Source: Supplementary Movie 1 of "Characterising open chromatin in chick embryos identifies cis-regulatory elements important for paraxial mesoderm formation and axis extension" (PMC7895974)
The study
The authors map accessible chromatin and gene expression along the axis of chick embryos, pick out stretches of DNA that might act as enhancers, and test them in living embryos with fluorescent reporters.

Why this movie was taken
It follows one candidate enhancer, TCF15 Enh-2 (about 700 bp, from upstream of the chick gene TCF15, which encodes a transcription factor). The enhancer is placed before a minimal promoter driving Citrine, a stable fluorescent protein, so Citrine reports enhancer activity, and signal may persist after activity stops. The plasmid was electroporated into a gastrula-stage (HH3+) embryo, which was cultured outside the egg and imaged on a wide-field microscope. Two panels show the same embryo: left, brightfield with fluorescence in green; right, the view the authors call darkfield, with fluorescence in grey. Anterior is left, posterior right. The methods give one image every 6 min for 20-24 h, with most embryos reaching HH10-11; no clock or scale bar is visible in the frames supplied.

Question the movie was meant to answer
When and where in the developing embryo is this candidate enhancer active?

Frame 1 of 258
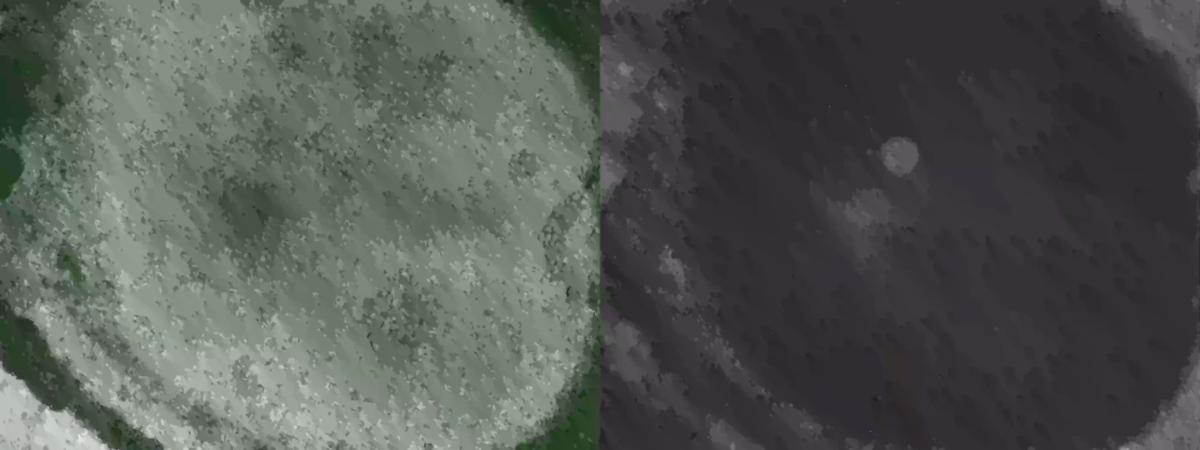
A gastrulating chick embryo lies as a flat disc, and its upper layer, the epiblast, holds the precursors of all embryonic tissues. At HH3+, epiblast cells converge on the primitive streak, lose their epithelial junctions and ingress to become mesoderm and endoderm; the order and position of ingression help set their fate. Later the node regresses posteriorly, laying down the axis while the flanking paraxial mesoderm segments into somites. In other work, TCF15 (Paraxis) is a bHLH factor of paraxial mesoderm and somites, needed for somites to become epithelial. The experiment asks whether Enh-2 can recruit enough activators to fire a minimal promoter, and in which cells. Plasmid uptake is mosaic and Citrine must be made and mature, so dark cells need not lack enhancer activity, and signal will lag its onset.

Now the embryo is still a broad disc without visible head folds, neural folds or somites. A denser central patch, with a vague band extending posteriorly, is probably the anterior streak, where cells pile up. No clearly patterned Citrine is evident: the weak haze over that patch could be early reporter, but autofluorescence or scatter from thicker tissue is equally plausible, and the isolated round spot is unlikely to be patterned expression.

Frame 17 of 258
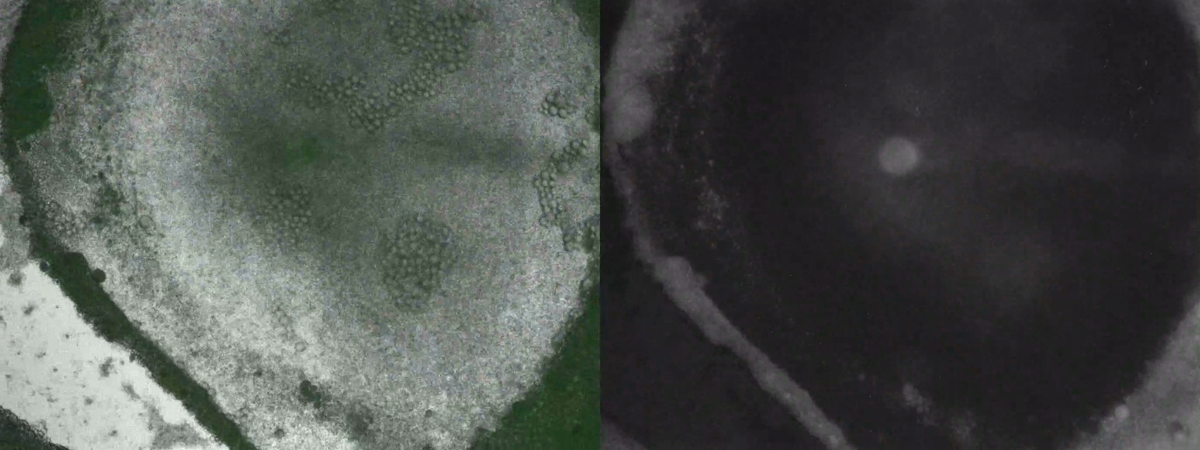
The embryo is still gastrulating, and its midline now reads more clearly: a dense band runs posteriorly from the central patch, as expected of a primitive streak where converging epiblast cells pile up and ingress. This supports placing the anterior streak, and probably the node region, at that patch, although better image clarity accounts for some of the sharpening. The tissue and its outer margin shift together, so this is mostly drift of the whole embryo, not node regression; no head folds or somites are visible. The clusters of round bodies are probably yolk-rich cells or droplets beneath the epiblast.

Enh-2 may just be starting to fire. A handful of very faint points appear at about 1.5 h in two places on the same side of the midline: a few beside the node, and a loose scatter well lateral to the streak further posteriorly. They hold their places over successive frames, so they are not noise, but they are too dim to separate early Citrine from autofluorescent debris. The round spot stays fixed while the embryo moves beneath it, so it is probably optical and cannot be read as Citrine in the node. The diffuse signal along the streak is more likely scatter or autofluorescence from thick tissue.

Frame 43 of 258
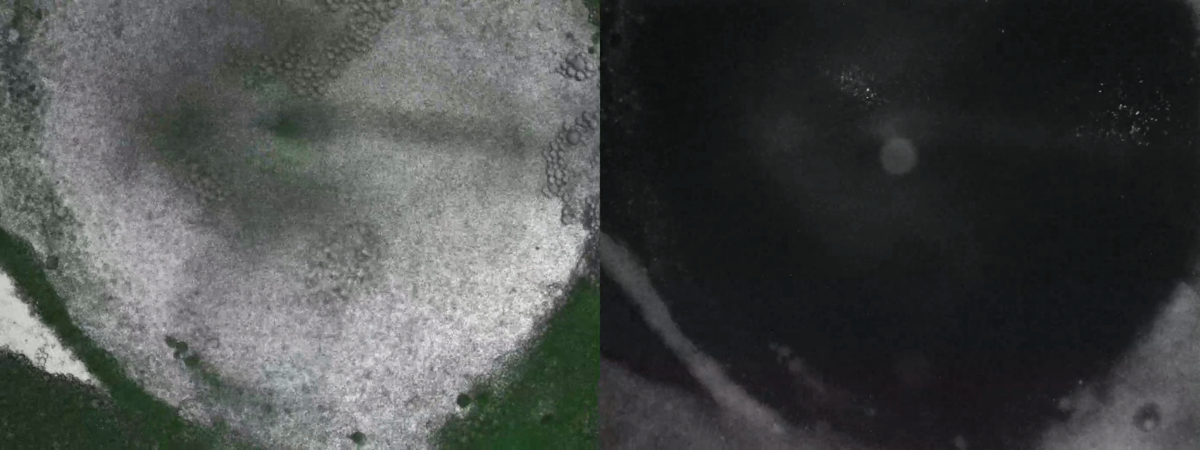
Enh-2 is now active in scattered cells of the gastrula: points of Citrine mark two groups, one beside and anterior to the node, the other further posterior. Both build up steadily from the first faint specks while the background dims, so general haze cannot explain them. Since Citrine must mature, transcription began earlier.

The posterior group moves toward the midline. Individual points can be followed as they approach the streak, and the group roughly halves its distance from it, ending beside and partly over the streak. Cells that have left the streak as mesoderm should travel the other way, so these are more probably epiblast cells converging to ingress, although depth is not resolved and some bright specks could be damaged cells. Enh-2 may therefore switch on before or during ingression. The anterior group instead shifts anteriorly, farther than the node does, while keeping its distance from the midline. The strong bias to one side could be uneven plasmid uptake.

The node is now a compact density, with another density farther anterior, possibly the emerging head process. The growing separation of the two Citrine groups suggests axial stretching as well as drift.

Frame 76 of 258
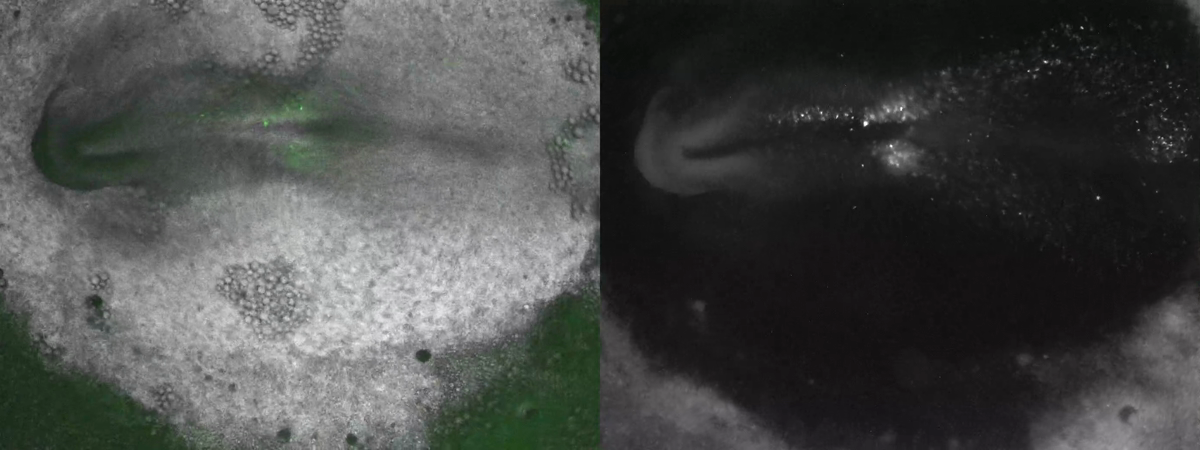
Enh-2 is now clearly active on both sides of the midline. The first anterior group draws out into a narrow file beside the axis, on one side only. A fan of dim cells then appears posterolaterally on that same side, at about 6 h; a granular patch opposite follows by about 7 h, and a fan on the second side last. The paired patches beside the node fit forming paraxial mesoderm. Cells in both fans drift away from the streak faster than the tissue around them, as expected of mesoderm that has ingressed and is migrating outward. In other chick embryos, outward migration of this kind is typical of intermediate and lateral plate precursors, whereas paraxial precursors move little sideways (PMC2435575), so the fans may include lateral fates. The first posterior group stays on the streak. The later, weaker second side favours uneven plasmid uptake. Its patch overlaps the fixed optical spot, but its granular brightening indicates real reporter.

Meanwhile the embryo shapes its head: a crescent-shaped head fold lifts anteriorly, sharpening late in the interval, around a midline furrow that is probably the early neural groove. The head front advances while the node shifts slightly posteriorly, so the axis is lengthening, with node regression probably starting. The head fold's smooth glow lacks cell-like points, so thick tissue explains it better than Enh-2 activity. No somites are discernible yet.

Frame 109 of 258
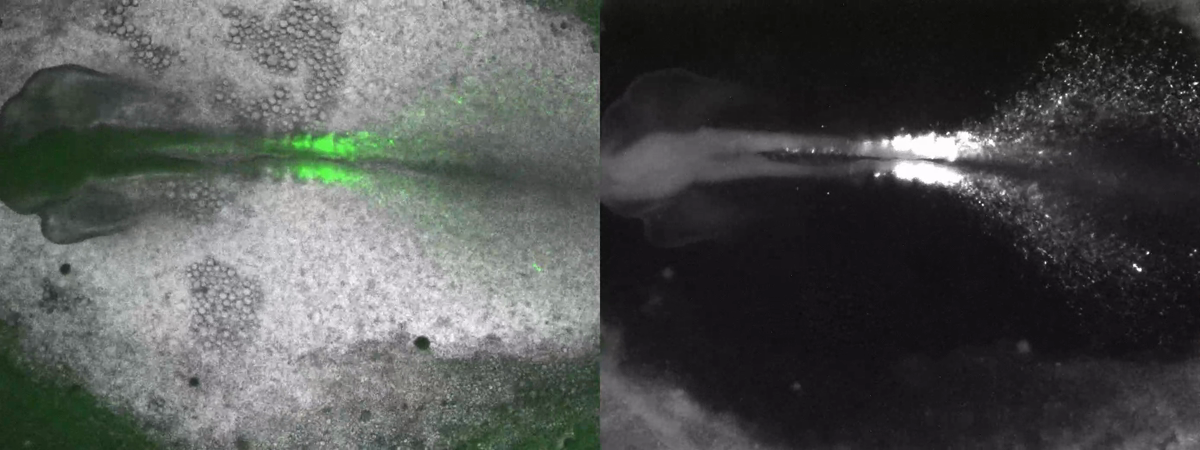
Enh-2 activity is now concentrated in paired strips of probable paraxial mesoderm flanking the midline, and that mesoderm has begun to segment. In brightfield, where Citrine does not hide the tissue, the first clefts appear on one side at about 9 h, and about three are visible by now. They bound a weakly labelled block and the front of the bright strip behind it, so these are probably the first somites.

Over roughly three hours, Citrine in the strips climbs to saturation in the fluorescence view and the two sides nearly match, supporting uneven uptake or detection as the cause of the earlier bias. The strips lengthen along the axis and the gap between them narrows, so convergent extension is probably packing labelled cells together while continued transcription adds stable Citrine. The punctate fans first keep spreading away from the streak, until about 9.5 h, then turn and draw toward the axis along with the surrounding flank. The streak between them carries only sparse points, and the earlier posterior group moves to the edge of view.

The neural folds rise and draw together, narrowing the groove, as the head extends anteriorly; the flaps beside it may be amniocardiac vesicles. The one-sided anterior file now lies within the groove and stays dim beside the strips, so it is probably axial or medial neural tissue rather than paraxial mesoderm.

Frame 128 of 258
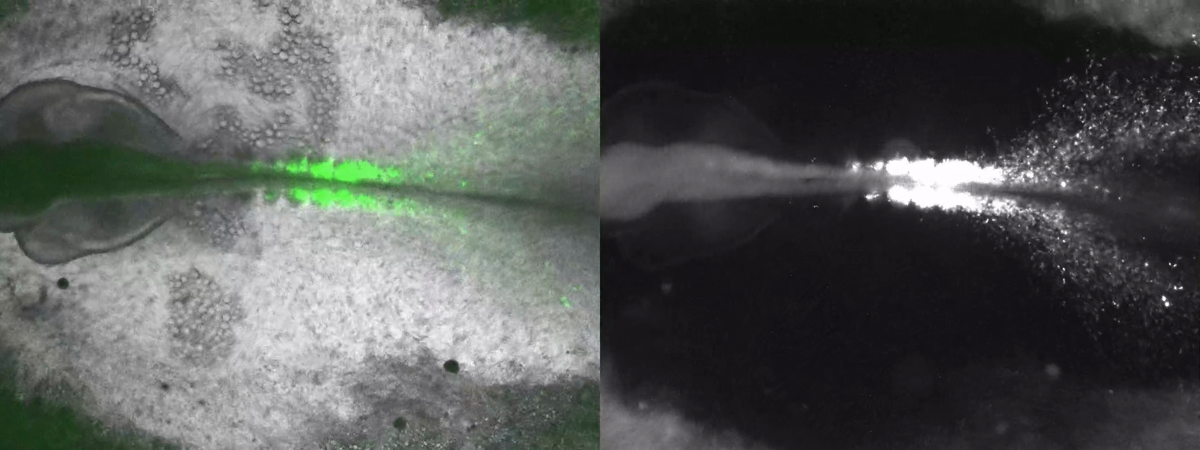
Paraxial mesoderm carrying active Enh-2 continues to segment. Over about two hours, the Citrine strips gain scalloped edges with persistent notches, and the brightfield image shows clefts at the same levels, so the notches are tissue boundaries rather than clumped, mosaic labelling. About four blocks per side can now be made out in the overlay, roughly two more than before; saturation merges them only in the fluorescence view. The small clusters just anterior to the strips lie in weakly labelled blocks of their own, probably the first somite or the rudimentary one that becomes visible in front of it in chick (PMC11025740).

The strips grow mainly at their posterior ends, where they merge with the fans. Their fronts barely move while posterior tissue landmarks shift backward and the fans close on the axis, so axial stretching and medial convergence both contribute, along with new reporter. The fans remain dimmer and punctate, which fits lower activity or less time to accumulate Citrine. The added glow between the strips is probably scatter rather than midline activity.

The neural folds come together behind the head, and the groove all but disappears from anterior to posterior. The closing folds cover the file of labelled cells, leaving that side of the neural tube slightly brighter but without distinct points. The flanking probable amniocardiac vesicles enlarge.

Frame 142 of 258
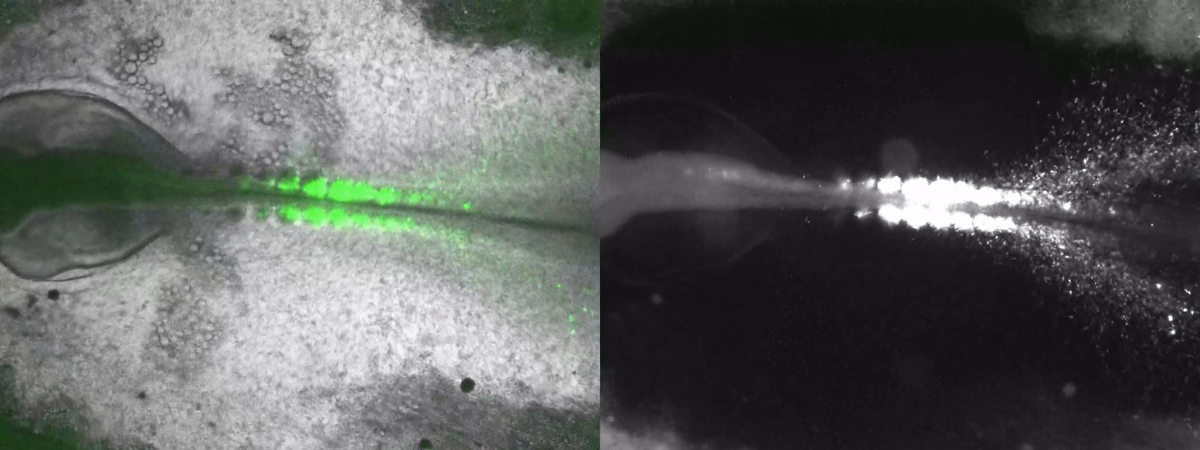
The paraxial mesoderm carrying active Enh-2 adds about one more somite pair. Over roughly 85 minutes, the notches deepen into clefts at matching levels on both sides, leaving about five blocks per side in the overlay, and the rounded block at the front of each strip becomes progressively more distinct. Boundaries are clearest anteriorly and fade posteriorly, as expected of a segmentation wave. In other chick embryos the first five somites form about every 75 minutes and later ones about every 90 (PMC11025740), so this pace is normal.

Behind them, the strips lengthen as scattered cells condense into their tapering ends. The inner fan margins draw toward the axis while tissue shifts posteriorly, so convergence, axial elongation and continued Citrine accumulation probably all contribute. A darker midline separates the strips more clearly, supporting little activity in the axial tissue there.

Faint cell-like points now emerge along one side of the head's neural tube. They lie on the same side as the earlier midline file and move anteriorly along the paths its cells were following when the folds covered them. They are therefore probably the same cells, carried into the closed neural tube, rather than new activation.

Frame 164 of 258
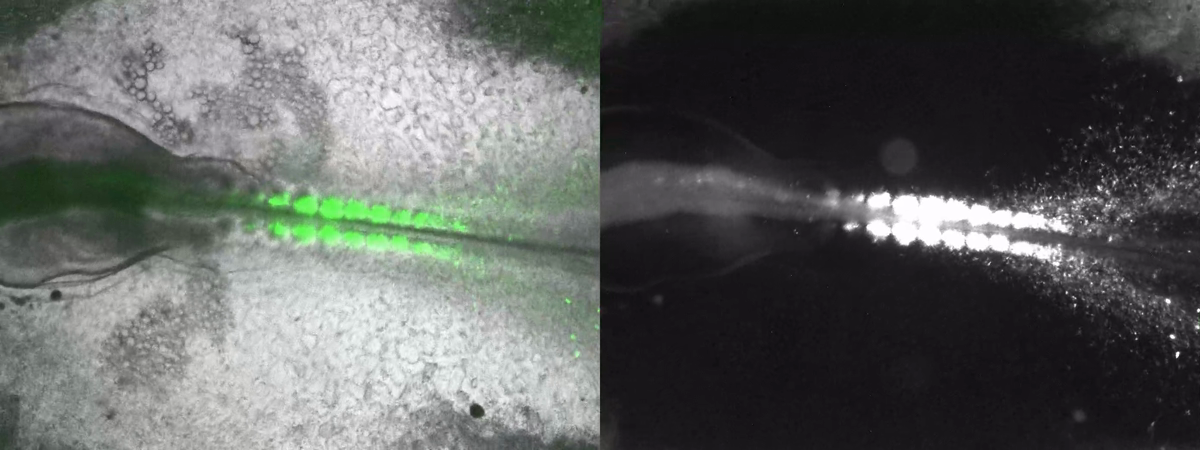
The paraxial mesoderm with active Enh-2 keeps segmenting from anterior to posterior. Over about 2.2 hours, the clefts between existing blocks deepen and new ones appear behind them, leaving about six rounded blocks per side at matching levels. This firmly supports somites. Probably one or two are added, as expected from chick's roughly 90-minute rhythm; other boundaries may only be emerging from saturation. Cells at each boundary are probably becoming epithelial, a step that needs TCF15 in other work, although this movie does not test that.

The strips extend posteriorly while their fronts barely move, and the fans retreat posteriorly and draw toward the axis. Fan cells therefore probably supply the unsegmented mesoderm as the axis elongates. Enh-2 appears active before segmentation, but stable Citrine cannot show whether older somites still use it.

Lateral tissue gains a mesh-like texture, perhaps an early vascular plexus, though focus may contribute. Head points remain faint, arguing against strong activation there.

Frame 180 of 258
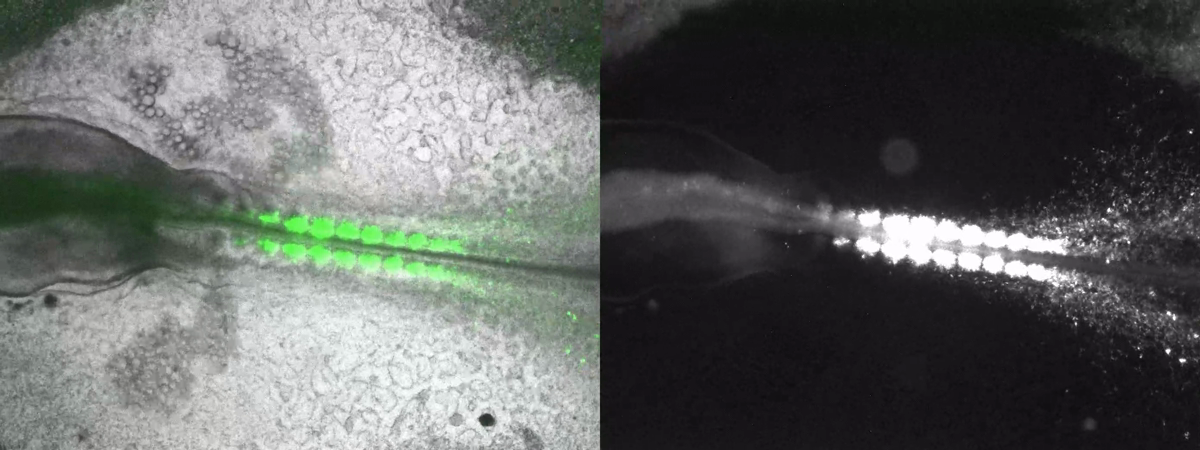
The paraxial mesoderm completes about one more segmentation cycle. Over roughly 95 minutes, a block rounds off from the front of each unsegmented strip, with its posterior cleft deepening gradually on both sides. This leaves about seven clear somites per side, plus the small anterior clusters, and fits the chick's roughly 90-minute rhythm better than clefts merely emerging from saturation. Existing somites also become rounder and more distinct, as expected if their cells are epithelializing.

The strips barely lengthen this time, so segmentation is consuming the visible unsegmented mesoderm about as fast as it is replenished. The fans thin beside the newest somites and persist posteriorly, consistent with cells joining the strips and the source retreating, although some may leave focus. The midline between the strips stays comparatively dark.

The lateral mesh sharpens and is now evident on both sides, strengthening the case for a vascular plexus. A diffuse glow beside the posterior head lacks cell-like points; it is probably thickening foregut or heart-forming tissue rather than Enh-2 activity.

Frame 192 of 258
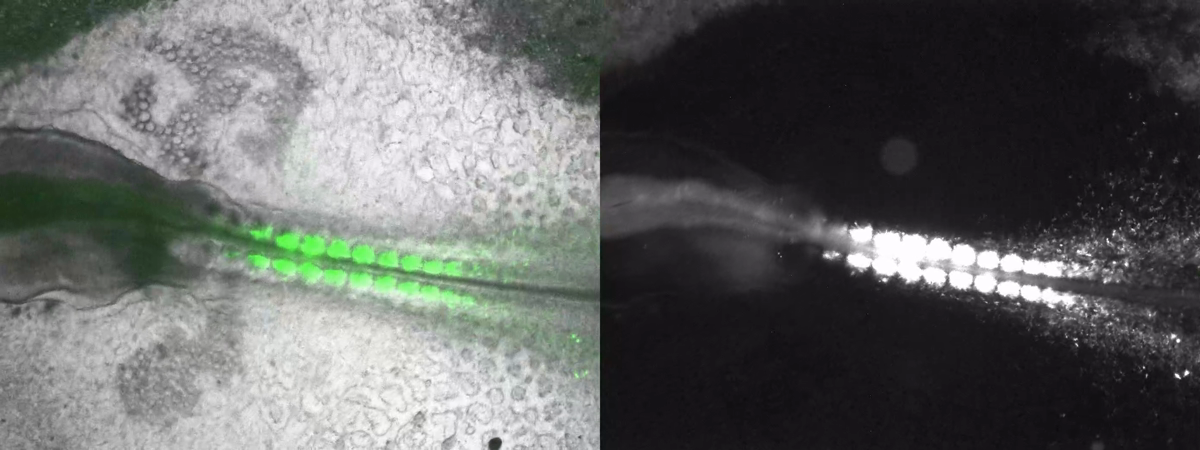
The paraxial mesoderm adds roughly one more somite pair. Over about 72 minutes, the front of each remaining unsegmented strip pinches into a small new block, its cleft deepening gradually. The row now holds about eight blocks per side, and a fainter notch behind the newest one probably marks the next boundary. The newest blocks are smaller and less round than older ones, as expected if their cells are still condensing and becoming epithelial.

Spacing between existing somites hardly changes while the strips' posterior ends advance only slightly relative to them, so cell supply roughly keeps pace with segmentation. The fans thin laterally but stay dense against the strips, fitting continued convergence. A sparse file of flecks persists just lateral to the somites on one side; these may be intermediate or lateral mesoderm, or labelled cells left outside the blocks.

Citrine stays saturated in older somites, so any decline in Enh-2 activity would be hidden. The tissue beside the posterior head darkens, probably from foregut or heart thickening, without cell-like reporter.

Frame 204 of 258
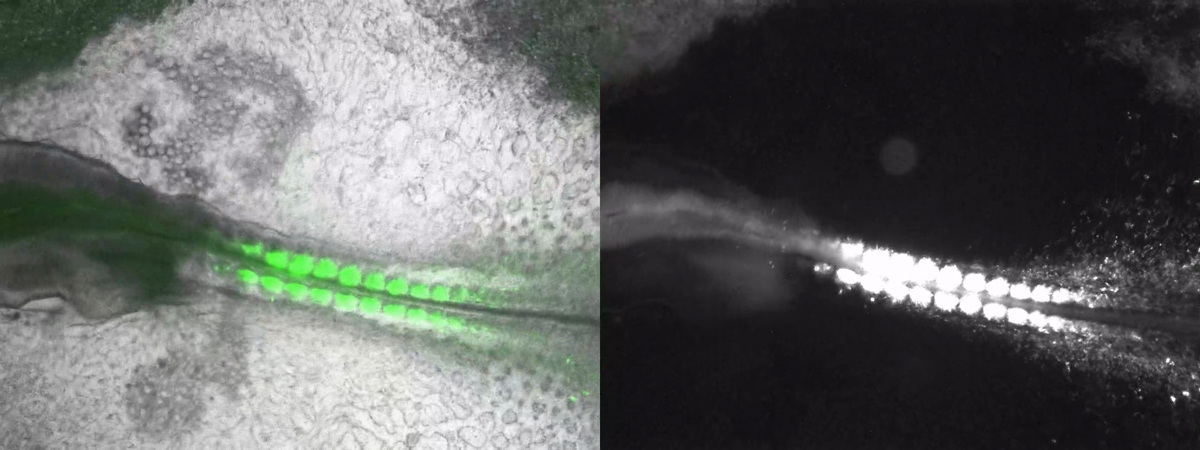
The paraxial mesoderm adds about one more somite pair. Over roughly 72 minutes, the faint notch behind the newest block deepens into a cleft, leaving about nine or ten blocks per side, and a further bulge forms behind it, more clearly on one side. The slightly older blocks round up as they separate, consistent with their cells completing epithelialization.

The somite row lengthens by somewhat less than one block, so incoming mesoderm still nearly matches segmentation. Beside the newest somites the fans thin further, and their bright cells now lie mostly posterior and close to the axis, supporting continued convergence and retreat of the source. The whole trunk also shifts sideways, most strongly at its posterior end, so much of the apparent displacement is drift and rotation rather than cell migration.

Enh-2 reporter remains strong in newly forming somites, so activity or recently made Citrine continues to accompany segmentation. The midline stays comparatively dark. Beside the posterior head, a rounded lobe begins to bulge from one side, probably the heart tube; it shows only diffuse glow, with no cell-like reporter.

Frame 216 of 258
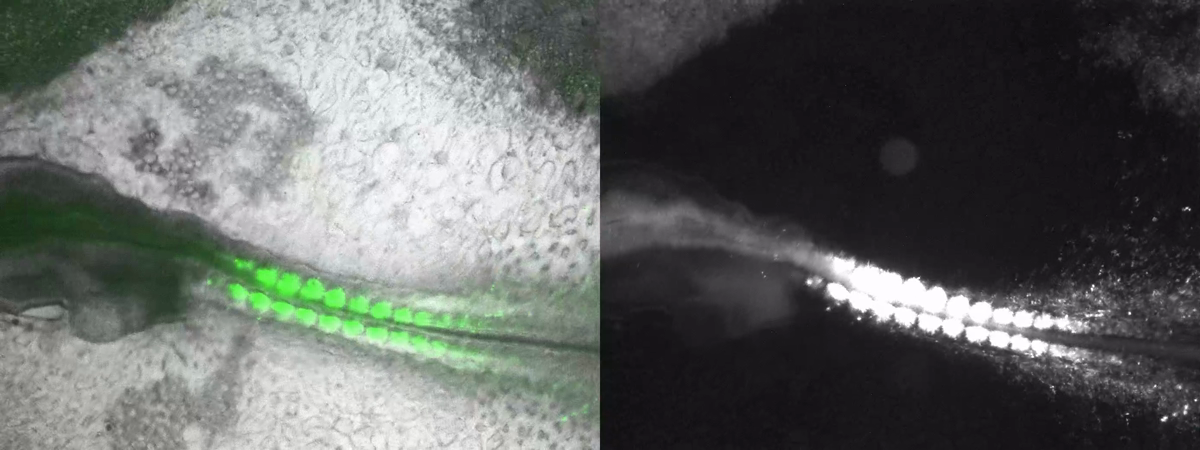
The paraxial mesoderm adds about one more somite pair. Over roughly 72 minutes, the bulge behind the last clear block pinches off gradually, bringing the row to about ten blocks per side, with fainter, irregular notches behind. Older somites shift together slightly anteriorly as the trunk tilts, but their spacing hardly changes, so this is mostly drift. The bright row's posterior end stays nearly in place and therefore gains about one block's length relative to them, suggesting that supply still matches segmentation.

Several anterior somites now run together on one side in the fluorescence view. They remain separate in the overlay, so saturation, scatter or focus explains this better than loss of their boundaries. Citrine-bearing fan cells still crowd beside the posterior strips, consistent with continued recruitment.

A rounded lobe gains contour beside the posterior head, probably the heart tube bulging to one side as the foregut region matures. It still shows only diffuse glow, giving no sign of strong Enh-2 activity there.

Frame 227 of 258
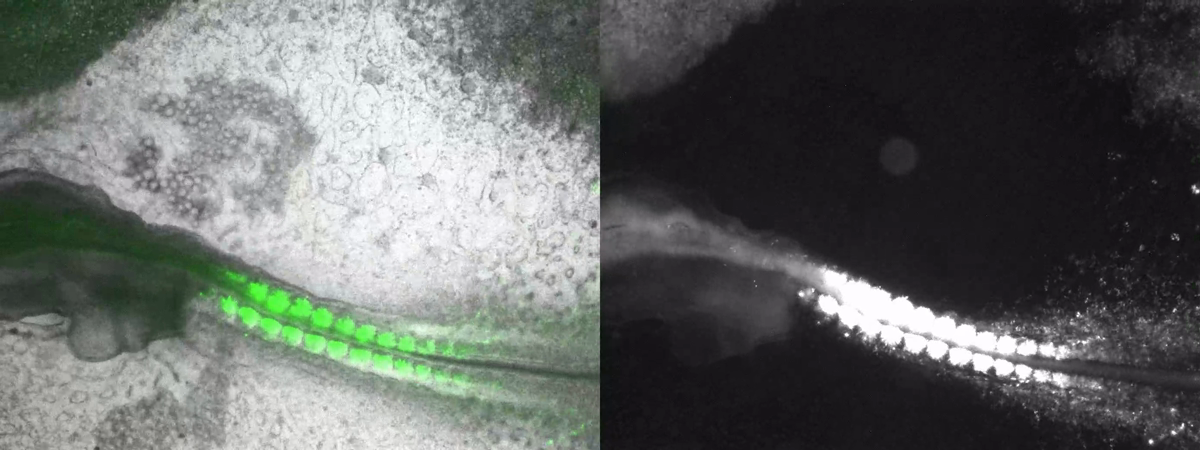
The paraxial mesoderm adds about one more somite pair. Over roughly 66 minutes, existing blocks shift anteriorly by most of a somite length while a new one separates gradually behind them, at nearly the level where the previous one formed. The row now holds about eleven per side, close to the expected HH10-11. Since neighbouring blocks keep their spacing, the trunk probably slides forward and bends as a whole, while the segmentation front moves back relative to the somites.

The newest blocks remain narrower than the older ones, probably because they are still compacting and have fewer or dimmer labelled cells. Anteriorly, saturated Citrine spreads across more clefts on one side and into the midline gap, but the overlay still shows separate somites, so scatter is likelier than new midline activity.

Fan cells still flank the posterior strips, so labelled mesoderm remains available. The probable heart lobe keeps its bulge and shows only diffuse signal, giving no evidence of Enh-2 activity there.

